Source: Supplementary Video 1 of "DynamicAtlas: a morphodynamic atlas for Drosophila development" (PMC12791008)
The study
The authors collect live and fixed whole-embryo light-sheet recordings of Drosophila melanogaster, wild type and mutant, align them in space and time, and measure how tissue at the surface moves during development.

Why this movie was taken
It is an example of a live wild-type recording. Histone-mCherry labels nuclei (shown in grey). The whole embryo was imaged with a multiview light-sheet microscope, and its surface was computationally unrolled into one flat map. By the paper's convention for these maps, anterior is left, dorsal is in the vertical centre, and ventral is at the top and bottom edges, which join on the real embryo. The map is distorted near the poles (left and right ends). Single panel, 484 frames. No clock or scale bar is visible in the two frames checked; the frame interval is not stated for this movie (1 min is given for other recordings in the paper). Dark areas may be places where nuclei are not on the projected surface or where signal is lost.

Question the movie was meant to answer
How do cells over the whole embryo surface move and rearrange over time?

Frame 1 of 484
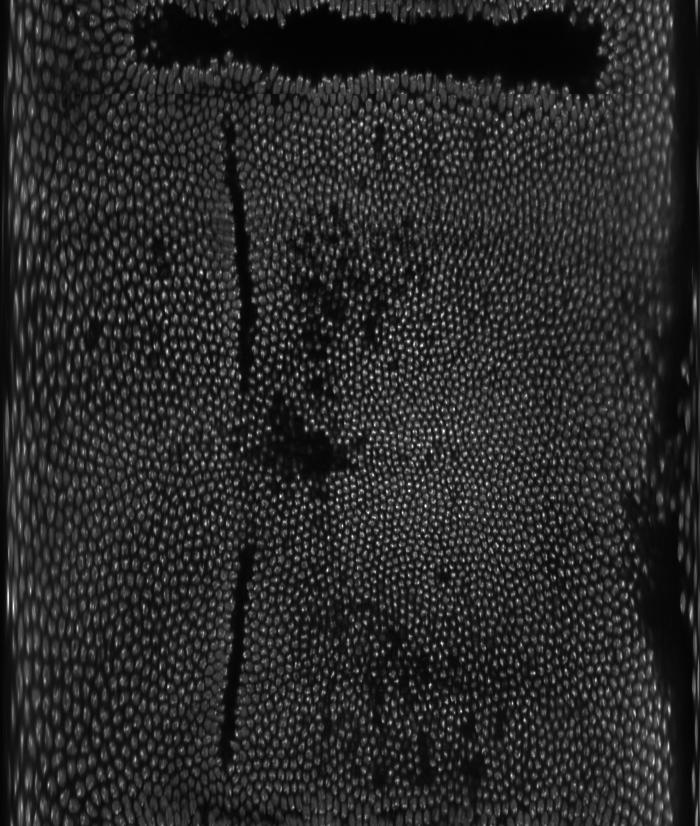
The embryo is an early gastrula, probably stage 6: a single epithelial sheet, already cellularized, that has begun to fold. Histone-mCherry marks each nucleus, so the movie can follow where cells go, though it shows neither membranes nor the myosin that drives them. In *Drosophila*, Twist and Snail make ventral cells constrict their apices and carry the mesoderm inside. Neighbouring ectoderm then extends the germband by exchanging neighbours, while the posterior midgut invaginates. The recording asks how these movements fit together across the whole surface.

Here the ventral furrow appears as a long nucleus-free band, where the mesoderm has probably left the surface. Nuclei along its margins are elongated toward it, consistent with flanking cells being stretched as the mesoderm pulls inward. On both flanks, a narrow transverse gap between head and trunk marks the cephalic furrow, where cells are leaving the surface; neither gap yet reaches the dorsal midline. Nuclei elsewhere are mostly compact ovals without obvious mitotic figures, as expected in interphase of cycle 14, before the mitotic domains divide.

The ragged posterior gap could include the midgut primordium, but pole distortion makes this uncertain. The patchy dorsal gap behind the cephalic furrow may simply be nuclei lying below the projected surface.

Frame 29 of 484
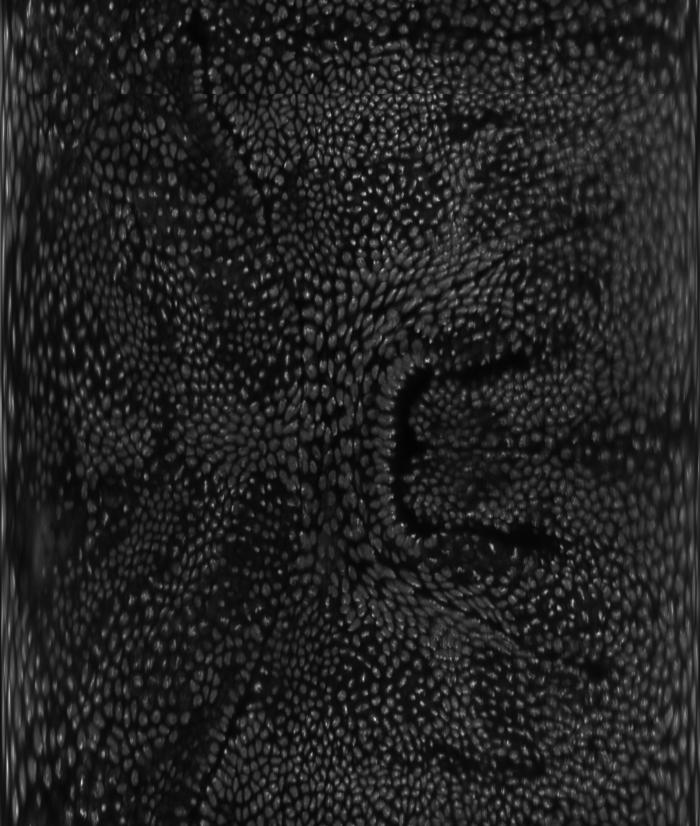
The germband has extended around the posterior pole and onto the back, taking the embryo to about stage 8. The mesoderm gap narrows to a ventral midline seam as flanking ectoderm meets. The cephalic furrow crosses the dorsal midline, then flattens there to a faint line, while its slanting sides persist. The posterior gap was indeed the midgut primordium: it deepens into a cup carrying a cluster of rounded nuclei, probably pole cells, then sweeps anteriorly along the dorsal midline. Its front advances by more than 1.5% of the mapped body length per frame until about frame 24, then slows sharply.

Neighbour exchange driven by polarized myosin, plus pull from the invaginating midgut, is known to power this extension; nuclei alone cannot separate them. A dorsal transverse fold forms ahead of the front, bends around it and largely flattens. Large, spaced, elongated nuclei there are probably amnioserosa, flattening as the germband displaces it.

Local patches of bright, compact chromatin appear in the head beside the cephalic furrow from about frame 18 and later in the trunk, consistent with cycle 14 mitotic domains dividing.

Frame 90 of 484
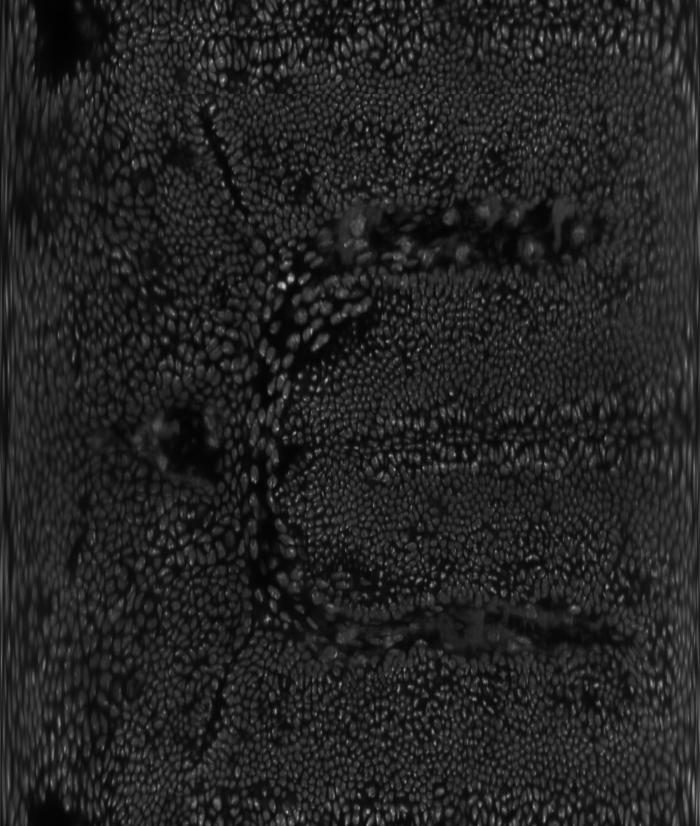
The germband completes its slow phase of extension, bringing the embryo to about stage 10. Its tip creeps forward until amnioserosa is squeezed into a thin arc of large nuclei against the head. The cleft at the tip closes early and its side arms fade later; a small midline pit left there is probably the proctodeum.

Amnioserosa cells are known to flatten by remodelling their cytoskeleton. Along both flanks, large blurred nuclei become visible in widening gaps, probably yolk nuclei beneath the thinned sheet, whose own nuclei may lie off the projected surface. These gaps later narrow. A similar patch opens on the dorsal head, its identity uncertain.

The cephalic furrow unfolds from its ventral end, leaving short lateral remnants, so its cells return to the surface. Near the anterior ventral midline a deepening hole is probably the stomodeum, the future foregut.

Ectodermal nuclei become smaller and denser, consistent with completed cycle 14 divisions. Larger nuclei flank the germband's midline, in presumptive neurogenic ectoderm; neuroblast delamination is not resolved.

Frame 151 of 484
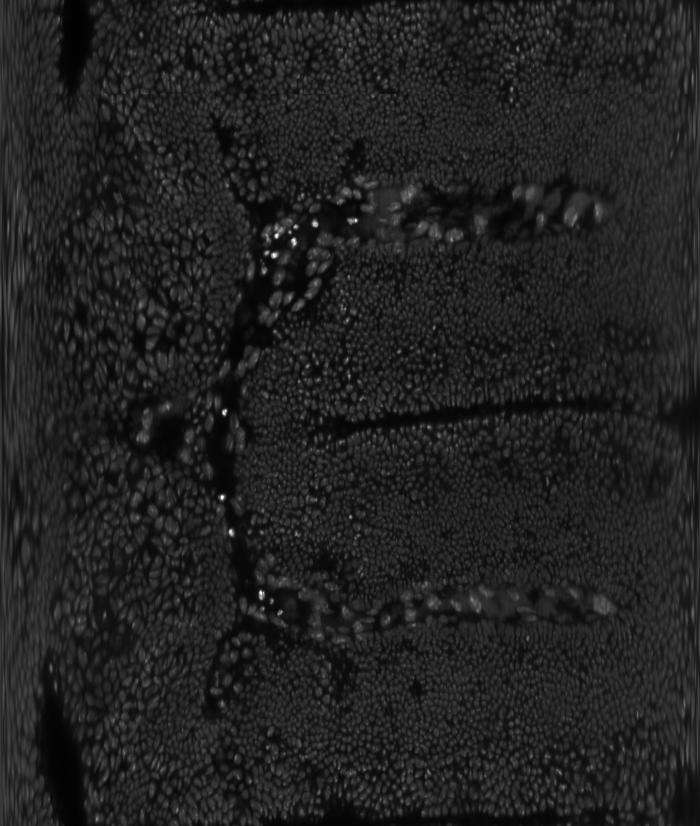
The germband has almost stopped extending, its tip creeping only slightly nearer the head, and its ectoderm is reorganising, probably late stage 10 to early 11. The large nuclei flanking the ventral midline give way to small, crowded ones, consistent with the late-dividing neurogenic ectoderm completing a round of mitosis. A groove opens along this midline, first on the anterior ventral side, then on the dorsally folded germband, and deepens. Midline cells and neuroblasts leaving the surface could produce it, but neither is resolved. The supposed proctodeal pit stays at the germband tip, ahead of the groove's end, until about frame 124. It then blurs into a faint midline line and narrows beneath the amnioserosa, so its identity remains open.

The amnioserosa arc thins to a few nuclei dorsally. Sharper large nuclei now line the flank gaps, so some I called yolk may be amnioserosa arms. Brilliant, compact spots accumulate at the arc's corners; their persistence suggests condensed, dying nuclei more than mitosis.

Late in the interval, paired clefts appear just behind the cephalic furrow remnants, enclosing larger nuclei of uncertain identity. The presumed stomodeal opening becomes a transverse slit.

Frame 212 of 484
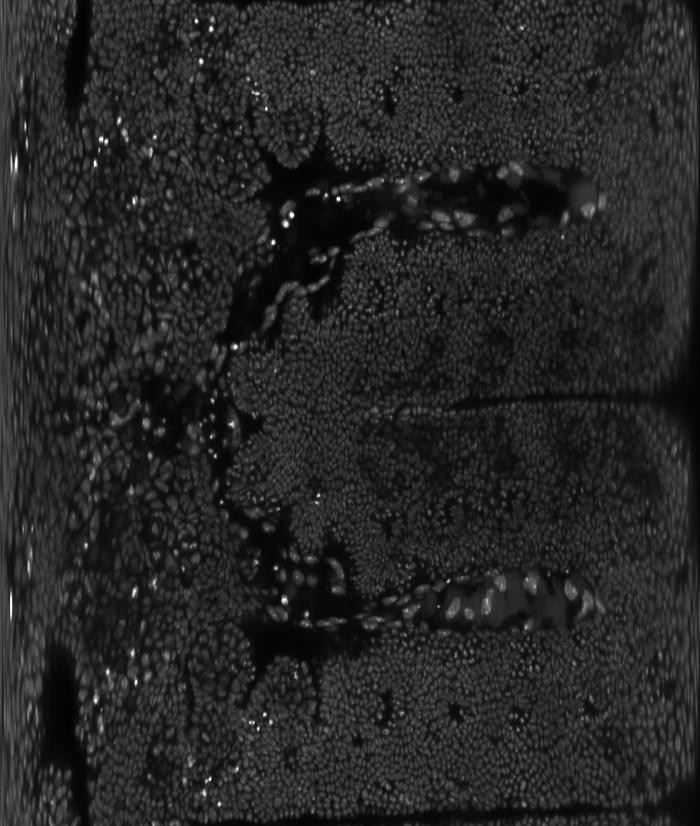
The germband holds its extended position while organ primordia form within it, placing the embryo at about stage 11. A faint early pit is joined by a regular series, one per segment along each flank. These are almost certainly tracheal pits, where known apical constriction carries airway precursors inside, so their nuclei leave the surface.

Behind the head, the clefts deepen and open around rounded lobes, identifying the earlier uncertain cells as probable gnathal segments. The midline groove closes progressively from the germband tip toward the posterior pole, as its flanking ectoderm meets. The small pit at the tip's midline opens again as a clear notch in the same place, which favours its identity as the proctodeum.

Amnioserosa nuclei thin into single files along the germband edge, consistent with a folded sheet seen edge-on. Brilliant spots at the arc's corners peak early, then decline, perhaps through engulfment of dead cells. New ones multiply across the head from about frame 195, matching the known onset of embryonic apoptosis, although mitoses may contribute.

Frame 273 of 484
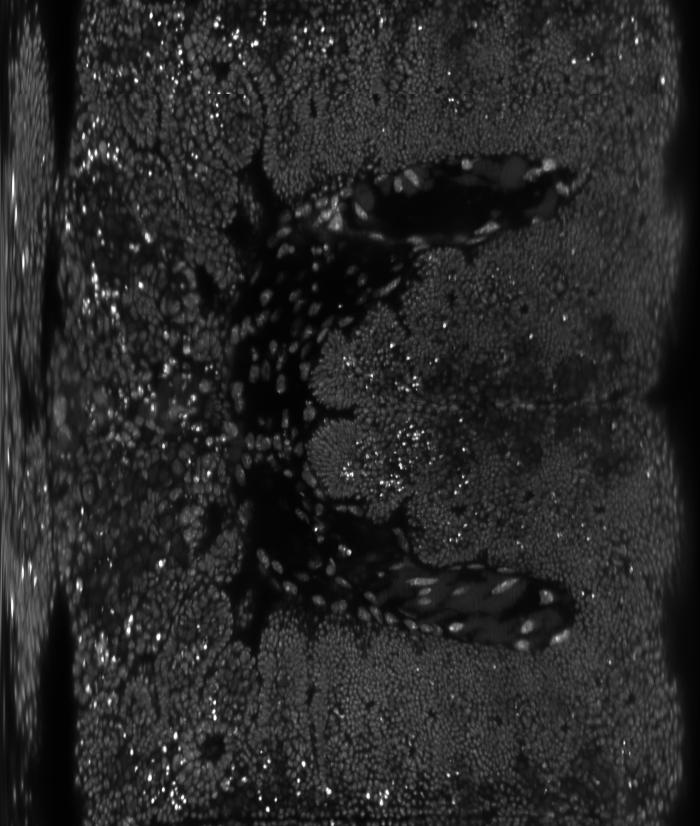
The germband reverses direction and begins to retract, taking the embryo from late stage 11 into early stage 12. Its rear ectoderm starts back toward the posterior pole first: between frames 220 and 240 it moves more than twice as far as the tip. The tip then withdraws from the head from about mid-interval, fastest near the end. The amnioserosa spreads into the space: single files of nuclei become a broad field of separate, large, oval nuclei, consistent with the folded sheet opening out. In other work, amnioserosa contacts and tension assist retraction, alongside germband cell-shape changes; nuclei cannot separate these. The same elongated nuclei now cross the flank gaps, so more of my "yolk nuclei" were probably amnioserosa.

The germband tip becomes two lobes around a deepening midline notch, supporting its identity as the proctodeum. Bright fragments cluster within the tip and spread through the ventral and dorsal head, probably reflecting mounting apoptosis, though some may be mitoses.

Tracheal pits narrow as their openings constrict. Two round pits, one on each side of the ventral midline behind the mouth, are probably salivary gland primordia invaginating.

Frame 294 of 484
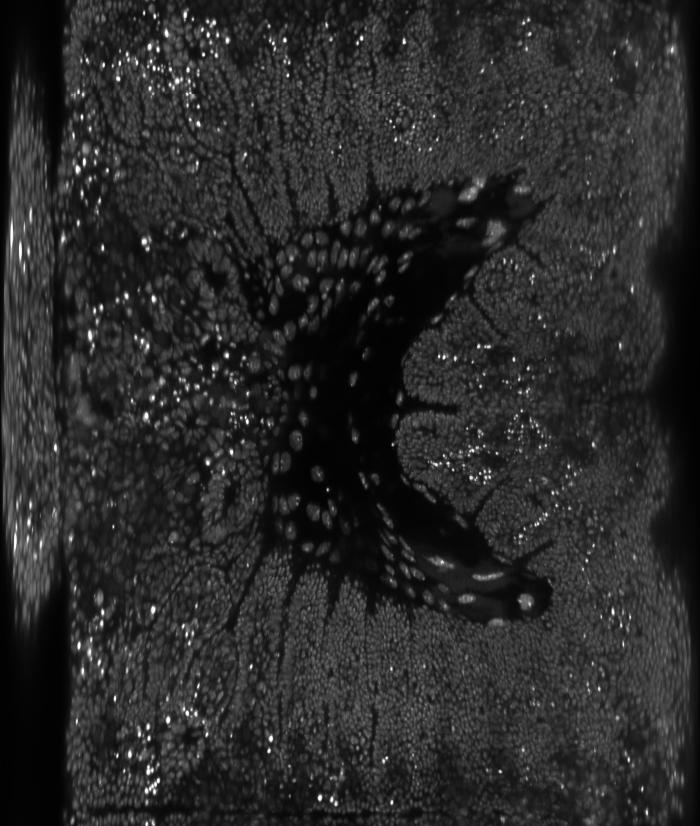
The germband is now in full retraction, probably mid-stage 12. Its tip withdraws throughout the interval and somewhat faster toward the end, while the lateral arms of the U-shaped fold shorten, so the amnioserosa's outline opens from a U into a crescent. Amnioserosa nuclei separate near the head, but a sparse zone widens beside the germband, crossed only by a file of narrow nuclei. Probably the sheet is stretched or dips below the projected surface there, rather than being torn.

The ectoderm is also dividing into segments. Narrow grooves cut in from the amnioserosa margin along the trunk flanks and lengthen ventrally, while others indent the retracting germband. In other work, segmental grooves require Hedgehog signalling and apical constriction at the segment edge; these nuclei show only the infolding.

The proctodeal notch stays at the midline and travels with the tip. Bright fragments nearby spread into rows, consistent with dying cells or debris inside macrophages. The salivary pits become less distinct, perhaps because their cells have internalised.

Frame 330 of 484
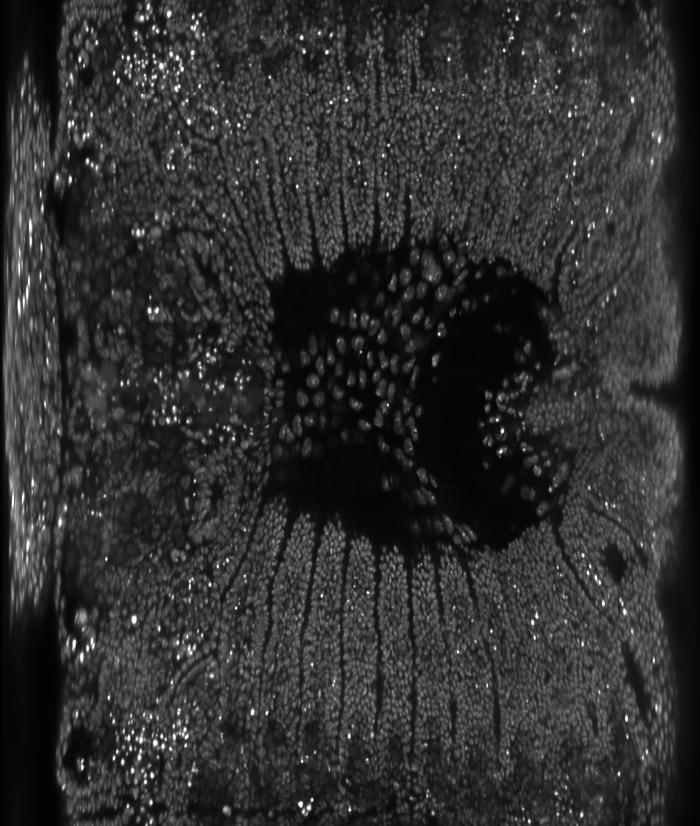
The germband nearly finishes retracting, bringing the embryo to late stage 12 or early 13. Its tip speeds up mid-interval, then slows near the posterior pole, while the amnioserosa opens from a crescent into a broad dorsal field of separated nuclei. The proctodeal notch becomes a slit closed in front by ectoderm, then travels to the pole, carrying the presumptive anus to its final position.

Small, bright nuclei appear between the amnioserosa and the germband, then gather around a tongue of tissue at its tip. They could be macrophages, which other work shows dispersing from head to tail at about this stage, or internal gut and yolk nuclei. Seeing them favours the amnioserosa lying off the projected surface there, not being torn.

Segmental grooves lengthen ventrally into a parallel series as the flank ectoderm straightens. A pit enlarges on one posterior flank, possibly a posterior spiracle primordium. Bright fragments move posteriorly with the germband, so many are probably carried by it.

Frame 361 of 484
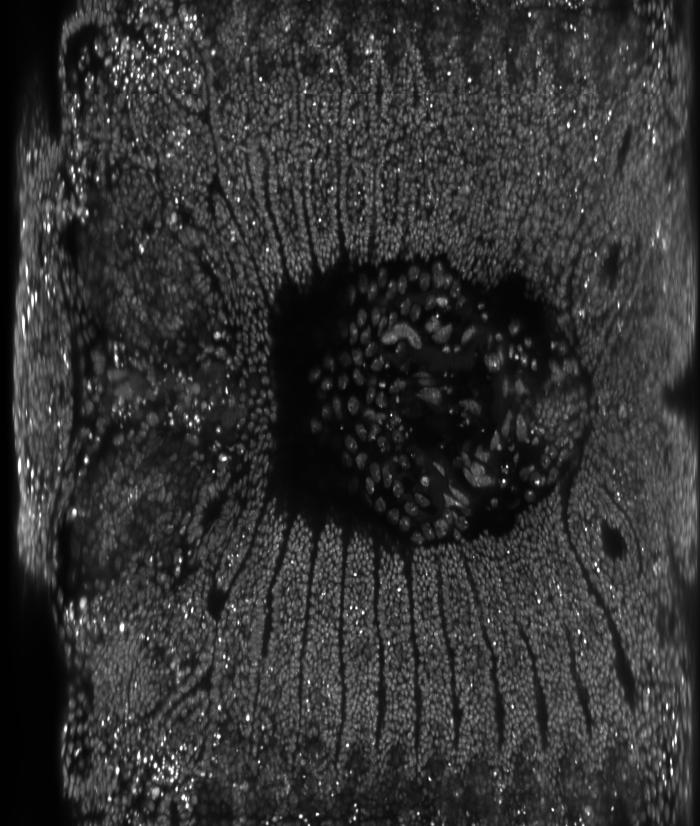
The germband completes retraction, bringing the embryo to about stage 13, ready for dorsal closure. Ectoderm rounds off behind the amnioserosa into a smooth rim. The flanks draw slightly closer beside the posterior amnioserosa but not beside its anterior part, so this is more probably the end of retraction than the start of closure. The anal slit shortens to a notch at the posterior pole.

From early in the interval, large, irregular nuclei appear within the dorsal opening. They are probably polyploid yolk nuclei, seen because the projected surface passes below the thin amnioserosa. Small bright nuclei scatter forward among them, consistent with macrophages migrating, although internal cells sliding into view could look similar. A dark cleft separates the packed tissue tongue from the rim, making it probably internal hindgut or midgut. Anterior amnioserosa nuclei leave a gap behind the head, more likely a dip than a tear.

Grooves lengthen in the posterior segments. A matching pit on the opposite flank strengthens the posterior spiracle identification, and from about frame 350 the two pits begin moving toward the dorsal midline, their spacing falling by about 8%. Paired, dense-nucleus domains in the dorsal head are probably developing brain lobes.

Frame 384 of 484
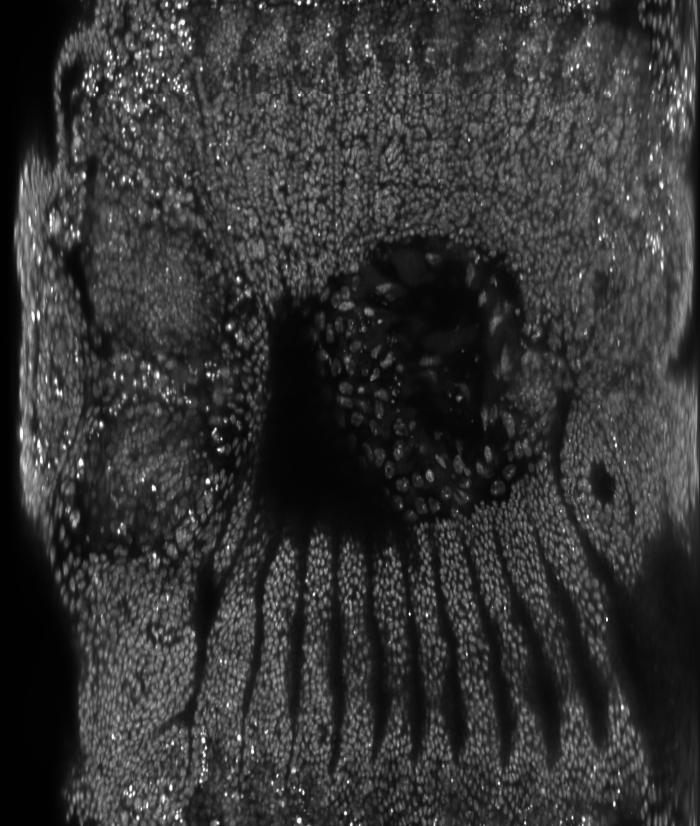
The embryo stays at about stage 13, and its rear epidermis converges while the trunk is still poised for dorsal closure. The posterior spiracle pits move steadily toward the dorsal midline from both sides, and their spacing falls by about a quarter. The flank edges draw in only marginally, and no seam forms at either end of the opening. In other work, the amnioserosa's area stays roughly constant for 1-1.5 h after germband retraction, before the flanks move [PMC9148979]. The pits lie in epidermis already continuous behind the opening, so their approach probably finishes the shaping of the tail rather than reporting closure. Amnioserosa nuclei remain widely spaced, so any contraction is slight.

The abrupt change at the end is not morphogenesis: grooves gape on one flank while fading on the other. Smaller versions came and went at least three times earlier, each time restoring almost the same view. A jump in surface fitting or alignment is therefore likelier than the embryo rolling. One flank is probably sampled near its outer surface and the other deeper, where groove walls meet.

The two rounded domains of dense nuclei in the dorsal head persist, supporting their identity as brain lobes. Groove width in these frames is a poor measure of segmentation progress.

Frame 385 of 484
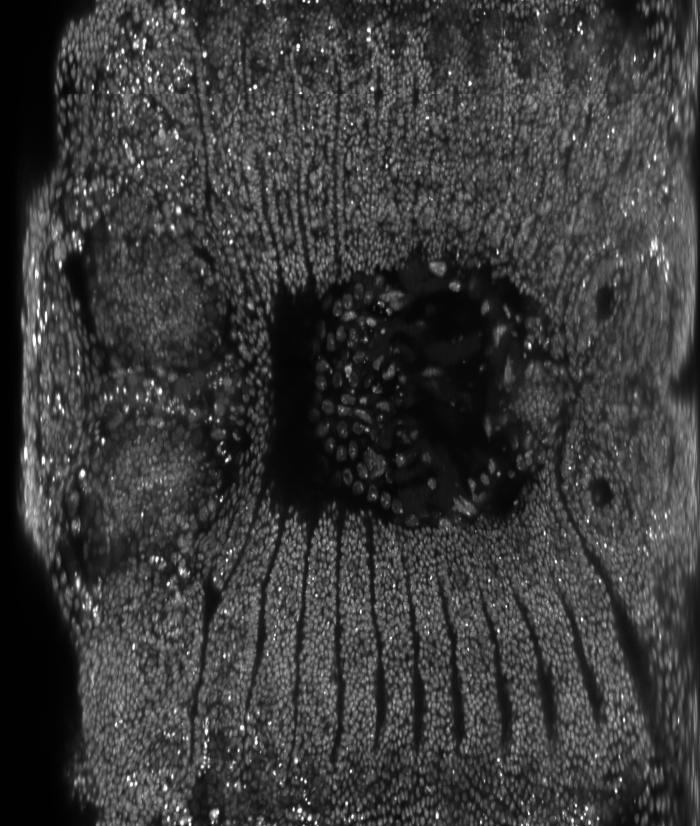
The embryo does not develop measurably in this single step; it is still at about stage 13, with dorsal closure not visibly under way. The abrupt change at the end of the last interval largely reverses. Grooves on one flank narrow from wide gaps to slits, while thin grooves reappear on the other. Tissue cannot fold and unfold across the whole trunk in one frame, so this supports a jump in how the surface is fitted or aligned. A muscle twitch is unlikely, since body-wall contractions are known to begin much later. The slightly smaller spacing of the posterior spiracle pits in this step cannot be separated from the jump.

The more even view shows a round pit on each side near the posterior end, strengthening their identity as paired posterior spiracle primordia. The nucleus-free wedge behind the head shrinks to a transverse band as amnioserosa nuclei reappear beside it, which argues further against a tear. Different large nuclei now show within the opening, probably because a different depth is sampled rather than because the cells migrated.

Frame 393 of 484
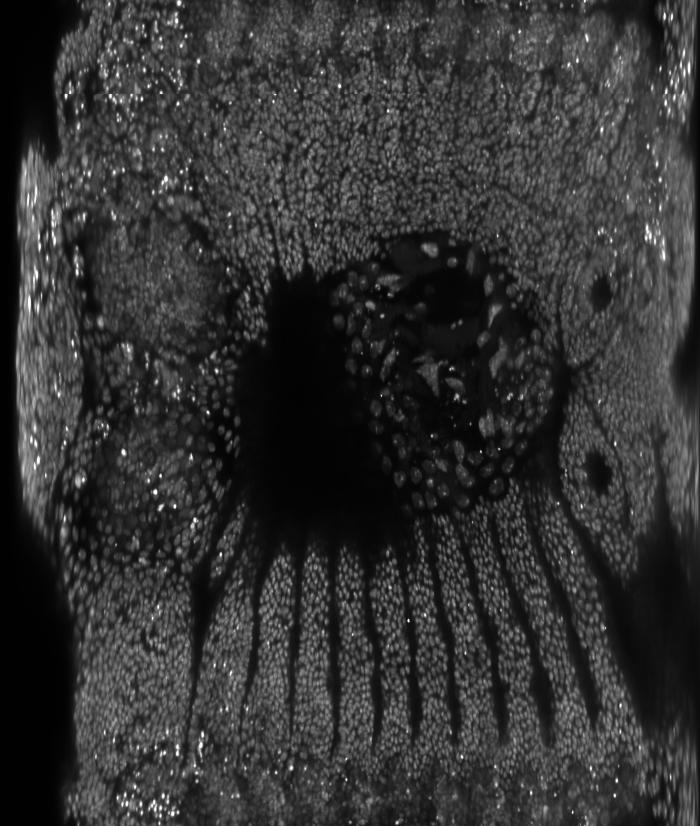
The embryo remains at about stage 13, and its rear epidermis keeps converging slightly. The posterior spiracle pits come a few percent closer even when the same view is compared, while the trunk opening narrows little if at all. The two appearances alternate almost frame by frame, with the even view returning twice before the gaping view holds. This repetition fits a jump in surface fitting or alignment and not movement of the tissue.

The alternation does sample the anatomy at two depths. On the gaping flank, posterior segmental grooves now reach the dorsal ectoderm edge, where they faded before. They are probably shallow there, so a deeper view misses them. Over the brain lobe on that side, larger, spaced nuclei replace much of the dense domain, consistent with head epidermis covering an internal lobe. Likewise, large oval nuclei, probably amnioserosa, replace the tissue tongue at the rear of the opening, supporting its identity as internal gut.

Anterior amnioserosa nuclei disappear again, probably because the sheet lies below the sampled surface. Both posterior spiracle pits persist in either view.

